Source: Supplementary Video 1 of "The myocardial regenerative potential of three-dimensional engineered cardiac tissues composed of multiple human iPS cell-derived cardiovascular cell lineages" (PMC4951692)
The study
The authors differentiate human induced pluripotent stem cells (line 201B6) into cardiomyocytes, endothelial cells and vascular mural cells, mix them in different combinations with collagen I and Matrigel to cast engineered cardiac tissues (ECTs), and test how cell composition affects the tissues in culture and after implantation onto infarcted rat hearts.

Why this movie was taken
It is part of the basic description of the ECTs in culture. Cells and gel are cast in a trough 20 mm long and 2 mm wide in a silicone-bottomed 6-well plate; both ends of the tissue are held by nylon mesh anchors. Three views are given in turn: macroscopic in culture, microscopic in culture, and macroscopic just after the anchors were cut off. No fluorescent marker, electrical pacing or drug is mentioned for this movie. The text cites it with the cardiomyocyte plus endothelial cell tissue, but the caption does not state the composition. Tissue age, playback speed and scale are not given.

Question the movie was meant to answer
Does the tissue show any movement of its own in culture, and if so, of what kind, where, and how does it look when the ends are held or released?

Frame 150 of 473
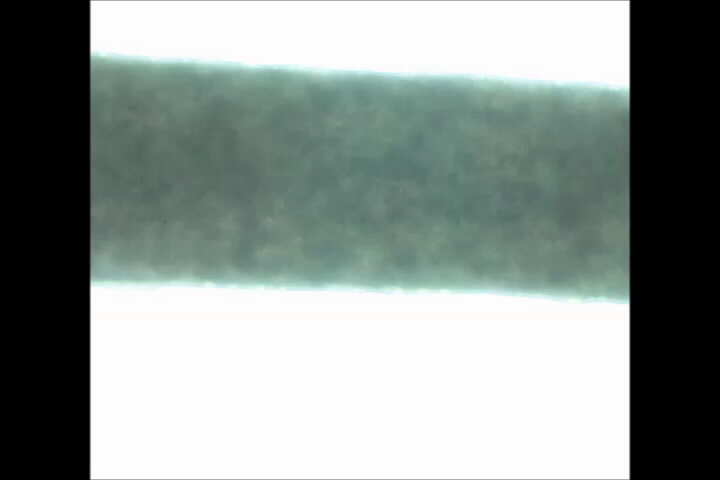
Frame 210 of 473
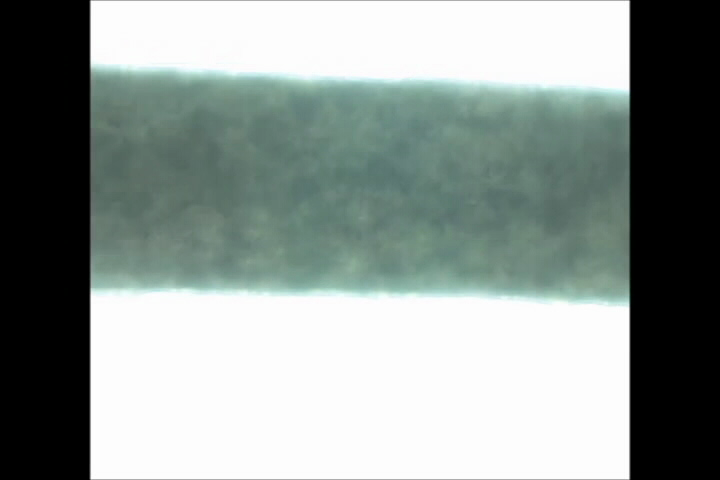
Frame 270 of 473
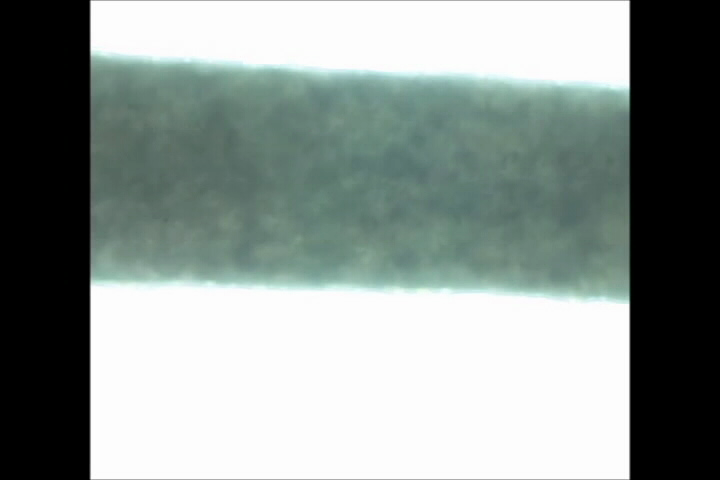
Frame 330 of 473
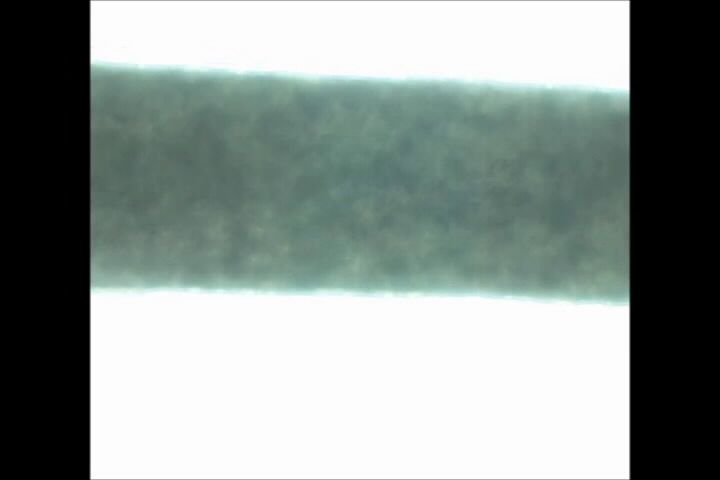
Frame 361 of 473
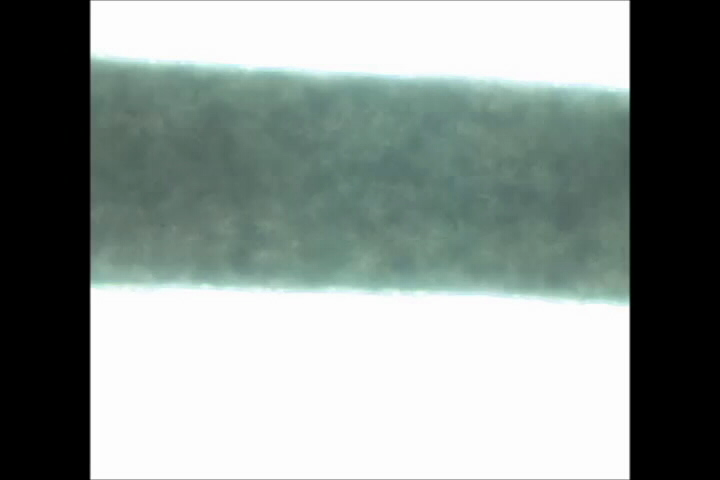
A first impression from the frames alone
Each beat pulls the held segment one way, then past rest to the other side. Seen: in repeated beats about 40 frames apart, the segment moves along the cord by about a tenth of its width, reverses through rest to a similar distance on the other side about 10 frames later, then eases back to the same resting place. Inference: two regions of the cord probably reach peak force at different times, as if contraction wins first near one anchor and then near the other. The second swing is as large as the first and briefly held, so simple elastic overshoot in a soft, damped tissue looks less likely. This may be a mechanical sign of slow or uneven activation, obtained without any dye.

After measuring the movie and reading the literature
Held heart tissue pulls in sequence each beat
In one strip of lab-grown human heart tissue held at both ends, all five filmed beats drew a segment first one way while stretching it and then the other way while it shortened, which suggests that different parts of the strip pull at different times.

The deciding tests, pacing from each end with voltage or calcium mapping and a non-beating control, cannot be run on this file. What follows establishes a movement, not its cause, in one segment of one tissue.

A cardiac strip fixed at both ends cannot shorten as a whole. If all parts pull equally and together, its interior should barely move. Here, in 5 of 5 beats, the segment moves left by about 23 px, passes rest, and moves right by about 21.5 px 11-13 frames later, then settles without a third swing. Each swing is about a tenth of the cord's width. The claimed hold at the second peak is only one or two camera frames, because about half the file frames are duplicates.

The segment also deforms. It lengthens by about 1.3-1.65% while pulled left and shortens by almost 1% while moving right. The left window switches to shortening before the right in 5/5 beats, with the middle between them in 4/5, at lags near the sampling limit. This resembles early-contracting muscle stretching a later neighbour. Some measurements fit badly: the cord narrows more than constant volume predicts and hardly widens when it shortens, so tilt or bending probably affects the strain values.

The macroscopic view offers mixed support. Lateral motion lags from right to left over the central cord, but not cleanly near the ends, and its period is 21 frames rather than 41. It may be another tissue. After release, one arm leads in 2 of 3 beats, too weak to use. The tied bundle in video 2 moves mainly one way in 2 beats, so there is no replication.

Unfitted chain models set the limit of inference. Travelling activation gives two swings, with ratio 0.44-0.78; a gradient in twitch speed with simultaneous activation also does, with ratio 1.43. The measured 0.92 lies between them. Unequal strength alone gives one swing. I put regional timing differences at about 87% and travelling activation as main cause at about 58%. 'Slow' activation is not supported.

The paper reports only spontaneous beating, and force from excised, field-paced segments (figures). The mechanism is old: Wiggers and the muscle duplex. Regional asynchrony in engineered tissue is already tracked. The nearest study saw a calcium wave in end-paced hiPSC strips but synchronous posts. What is left as new is the interior push-pull sequence in one unpaced strip: a new case of a known kind.

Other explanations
1) Simultaneous activation with a gradient in twitch speed. For: the toy also gives a biphasic swing and graded switch times; its ratio is 1.43, so the measured 0.92 lies between it and the travelling-wave runs. Against: the macro phase band, itself incomplete. About 29% as main cause; a mixture is likely. Not excluded. 
2) Out-of-plane tilt, bending or rotation producing part of the apparent strain or motion. For: oblique movement, one view, width changes that do not match constant volume. Against: large axial reversal in 5/5 beats and strain that depends on phase, not position. Probably contaminates strain; about 7% as main cause. 
3) Unequal strength with simultaneous, equal kinetics. Against: toy gives a one-way swing, ratio 0.0. About 2%. 
4) Elastic or inertial overshoot. Against: a rebound of 0.92 should ring, but there is no third displacement swing. The small late lengthening could be minor recoil. About 3%. 
5) Stage, camera or codec. Against: internal strain and flat rest. No fixed object lies in the micro field, so small added rigid motion is untested. About 1%.

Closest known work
Nearest: PMC8828044 (opened). hiPSC heart strips paced at one end; calcium wave crosses in about 50 ms (about 0.16 m/s) and 'should translate into a contractile wave', but posts moved synchronously. Same: held strip, sequential activation expected. Differs: paced, fibrin, read at end posts. Left as new: interior displacement and strain sequence in one unpaced strip. 
PMC4821177 (opened): Wiggers' finding that early myocardium stretches later myocardium, and in-series muscle duplexes with delay; it also names kinetic differences as an alternative. Same mechanism, different tissue. 
PMC7511828 (opened): hiPSC-CM sheets; mechanical order need not follow electrical order; passive stretch of the centre suggested. Counts against reading activation from motion. 
PMC6895104 (opened): image correlation of beating propagation and synchrony in culture. 
PMC10965069, PMC13492994 (opened): label-free strain in microbundles, including regional asynchrony and extension. The swing through rest was not found in the passages read; these papers were not read whole.

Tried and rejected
Macro width kymograph failed at a fixed threshold; replaced by edge-centre tracking; separate sub-pixel registration recovered a synthetic 1.5/0.7 px shift. Conduction velocity not given: playback rate, scale and tissue identity are unknown. Freed tissue: left arm leads by about 2-4 frames in 2 of 3 beats, no clear lead in the third, hand-held camera; not used as support. s3 as replicate: tied bundle, mainly one-way. Amplitude-only toy rejected; kinetic-gradient toy could not be. Toys used one twitch shape, were not fitted, and the segment's position along the cord is unknown.

